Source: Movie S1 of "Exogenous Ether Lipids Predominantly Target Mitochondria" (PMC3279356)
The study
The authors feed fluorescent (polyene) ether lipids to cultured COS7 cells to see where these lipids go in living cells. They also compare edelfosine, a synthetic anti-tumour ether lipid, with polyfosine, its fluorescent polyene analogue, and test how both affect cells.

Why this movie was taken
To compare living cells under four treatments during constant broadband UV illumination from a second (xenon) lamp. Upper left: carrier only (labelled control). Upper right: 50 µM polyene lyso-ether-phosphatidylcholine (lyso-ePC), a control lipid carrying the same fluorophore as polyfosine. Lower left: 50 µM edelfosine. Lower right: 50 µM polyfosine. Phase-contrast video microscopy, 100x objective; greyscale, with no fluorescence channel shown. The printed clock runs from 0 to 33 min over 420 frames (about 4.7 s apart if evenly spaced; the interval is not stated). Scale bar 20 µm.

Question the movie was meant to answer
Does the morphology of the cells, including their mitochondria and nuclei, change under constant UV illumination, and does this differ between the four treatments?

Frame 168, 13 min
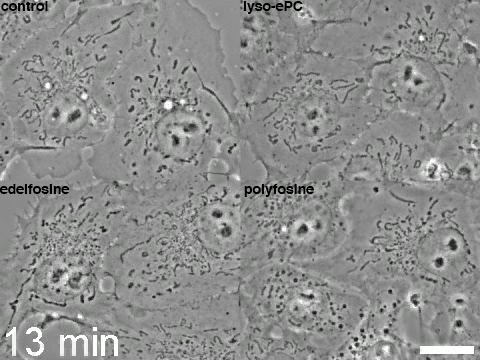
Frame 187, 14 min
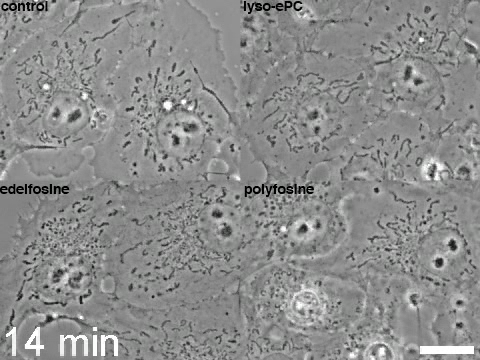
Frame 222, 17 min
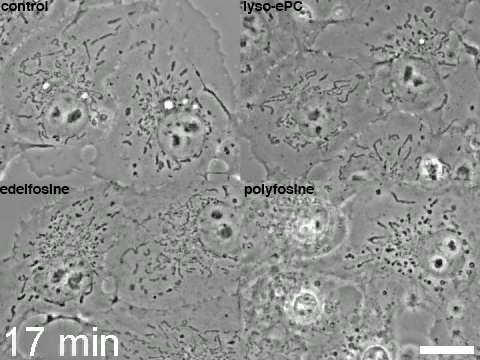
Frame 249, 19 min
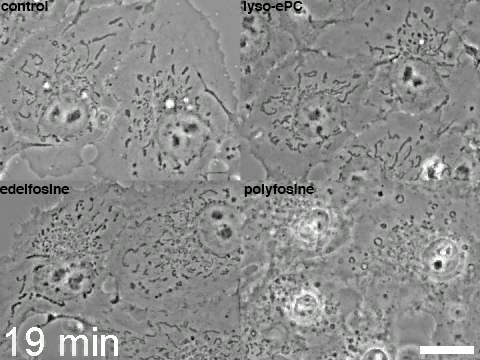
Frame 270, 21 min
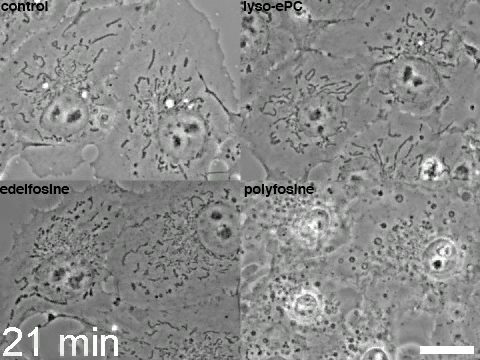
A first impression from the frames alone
Collapse is all-or-none in each cell but staggered over about 8 min across cells given the same drug and light. Seen: each polyfosine cell keeps rods or threads for many minutes, then its mitochondria round, darken and lose density within tens of seconds. The cells fail in the order lower-edge (about 13.5 min), lower-left (14), upper-left (16.5 to 17), right-hand (18 to 19), corner (21.5 to 22). Inference: a damage dose crosses a cell-wide threshold, with uptake, antioxidant reserve or thickness setting the time. Because early failures are clustered, a signal spreading between neighbours is also possible, but the last cell to fail lies near early-dying ones, which weakens a simple wave.

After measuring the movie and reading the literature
Drugged cells lose their mitochondria one by one
In one movie of UV-lit cells given a fluorescent anti-tumour lipid, all five visible cells lost their mitochondria at different times over about eight minutes, and in most measurements the mitochondria had slowed markedly minutes before, so the collapse ends a gradual decline.

What cannot be tested comes first. The movie has no potential, ATP or lipid signal, no UV dose or beam profile, and no second field. A dose threshold, and the reason why cells differ, therefore stay untested.

What is seen: 5 of 5 polyfosine cells lose their mitochondria one after another, at about frames 170, 177, 213, 229 and 270-275, a spread of about 8 min, in the order the first reader gave. No cell in the other three panels collapses. Focus and splicing do not explain it: neighbours stay sharp and the quadrant shows no jump.

The abruptness within a cell is weaker than 'all-or-none'. Compared with organelle losses in the other panels, the loss is significantly tighter in the lower-left and right-hand cells (middle half within 2-7 frames), borderline in the upper-left cell, and not shown in the lower-edge and corner cells, where few organelles can be followed. In all, 119 of 182 organelles paled within 71 s, and 39 did not pale within the 30-frame window. Single organelles fail ahead of their neighbours.

Nor are the cells unchanged until then. Dark-feature strength rises 14-30 frames before collapse in all five. Motion falls too. My first measure of this was partly circular, since its search window ended at the collapse. A blind re-test still finds slowing before collapse in 5 of 5 cells at the standard setting, 39-68 frames ahead, with 0 of 6 other regions crossing. It is not clean: rank agreement is 0.70-1.0 over 48 settings, the corner cell's time wanders, the right-hand cell crosses late in three settings, and an edelfosine region slows late at loose thresholds. A constant delay is no longer claimed.

The likeliest reading is a gradual decline inside each cell with a faster end. A neighbour-to-neighbour wave is unlikely to be the main driver: a published photodynamic calcium wave travels at 5.6 um/s, adjacent cells here differ by minutes, and the lower-left cell had slowed before its neighbour collapsed. Uneven light and slow bystander effects remain open.

The source paper already states that some cells began fragmenting after 10 min and others after 15-25 min, then condensed and disintegrated; Fig. 10D shows collapsed beside intact cells. Caspase-3 appears only after hours in Fig. 8 (10 uM, no UV video). Photodynamic fragmentation, cell-wide coupling and tube-to-sphere shortening are known. What remains is per-cell timing and the slowing before collapse, in five cells of one field: ordinary, with one testable lead.

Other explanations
1. Signal spreading between neighbours as main driver (about 15%). Decisive test (isolated versus touching cells) cannot be run here. For: lower-edge and lower-left are adjacent and fail 7 frames apart. Against: a published photodynamic Ca2+ wave moves at 5.6 um/s (PMC4496347), crossing this 45-um-wide field in seconds; the corner cell near the early lower-left cell fails about 95 frames later; lower-left had slowed before its neighbour collapsed. In Fig. 10D a further cell at the bottom edge is collapsed by 17 min with a less affected cell between. A slow bystander effect is not excluded.
2. Uneven UV (about 15%). No lamp profile exists to test it. Against: no smooth gradient in the timing map, but five cells cannot map a field.
3. Wave inside a cell. Plane-wave fit: lower-edge only (n = 9, p = 0.03 uncorrected); lower-left, upper-left, right-hand p 0.43-0.65. Not supported; not excluded at 4.7 s sampling.
4. Focus or splice artefact (under 3%): neighbours stay sharp while one cell changes; no jump.
5. UV alone or fluorophore alone: no collapse in carrier or lyso-ePC cells; lipid loads not matched in this movie.
6. Mere slow ageing under UV: edelfosine A falls to 0.59 of baseline motion and carrier A to 0.71 by the end, so part of the slowing may be general; polyfosine cells fall earlier and further.

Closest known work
NEAREST, opened: PMC3279356 (source): same movie; states the staggered start and the order fragmentation, condensation, disintegration. Left over: per-cell times, measured synchrony in 2-3 cells, slowing and darkening before collapse.
PMC2939899 (opened in passages): chlorin photosensitiser; potential loss and fragmentation within seconds to minutes, membrane leakage at 3-4 min, with phase contrast. Same sequence; pulse light, other drug; no cell-to-cell timing in the passages read.
PMC6009383 (opened, abstract only): irradiating about half the mitochondria of a dye-loaded cell depolarises the rest. Same cell-wide coupling; different dye and readout.
PMC5762872 (opened in passages): uncoupled tubes shorten to ring-looking spheroids within minutes. Same shape change; chemical cause.
PMC13192729 (opened in passages): label-free; permeability transition hits mitochondria of a cell at different times. Ionophore, no light.
PMC4496347 (opened in passages): photodynamic bystander death via gap junctions; the rival.
PMC9146742 (opened in passages): stochastic permeability transition under photon stress.
PMC5808065 (opened in passages): photodynamic depolarisation not blocked by cyclosporin, so 'permeability transition' is not assumed here.
PMC13628624 (not opened, search abstract): single-cell timing of photodynamic permeabilisation varies among bacteria.

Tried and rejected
WITHDRAWN: constant slowing-to-collapse delay, and rho = 1 'at all settings' from a search window that used the collapse time; replaced by a check. Within-cell synchrony was null for lower-edge and corner cells and borderline for upper-left. Plane wave within cells: null in 3 of 4. Aspect ratio: too noisy. Raw brightness: quadrant drift. Whole-region percentiles of the change map: contaminated by early motion and, in the corner, by a neighbour. The organelle-loss detector also fires on moving organelles in other panels. Searches for motility arrest, phase-contrast precedent and uptake-dependent time to death gave no match.

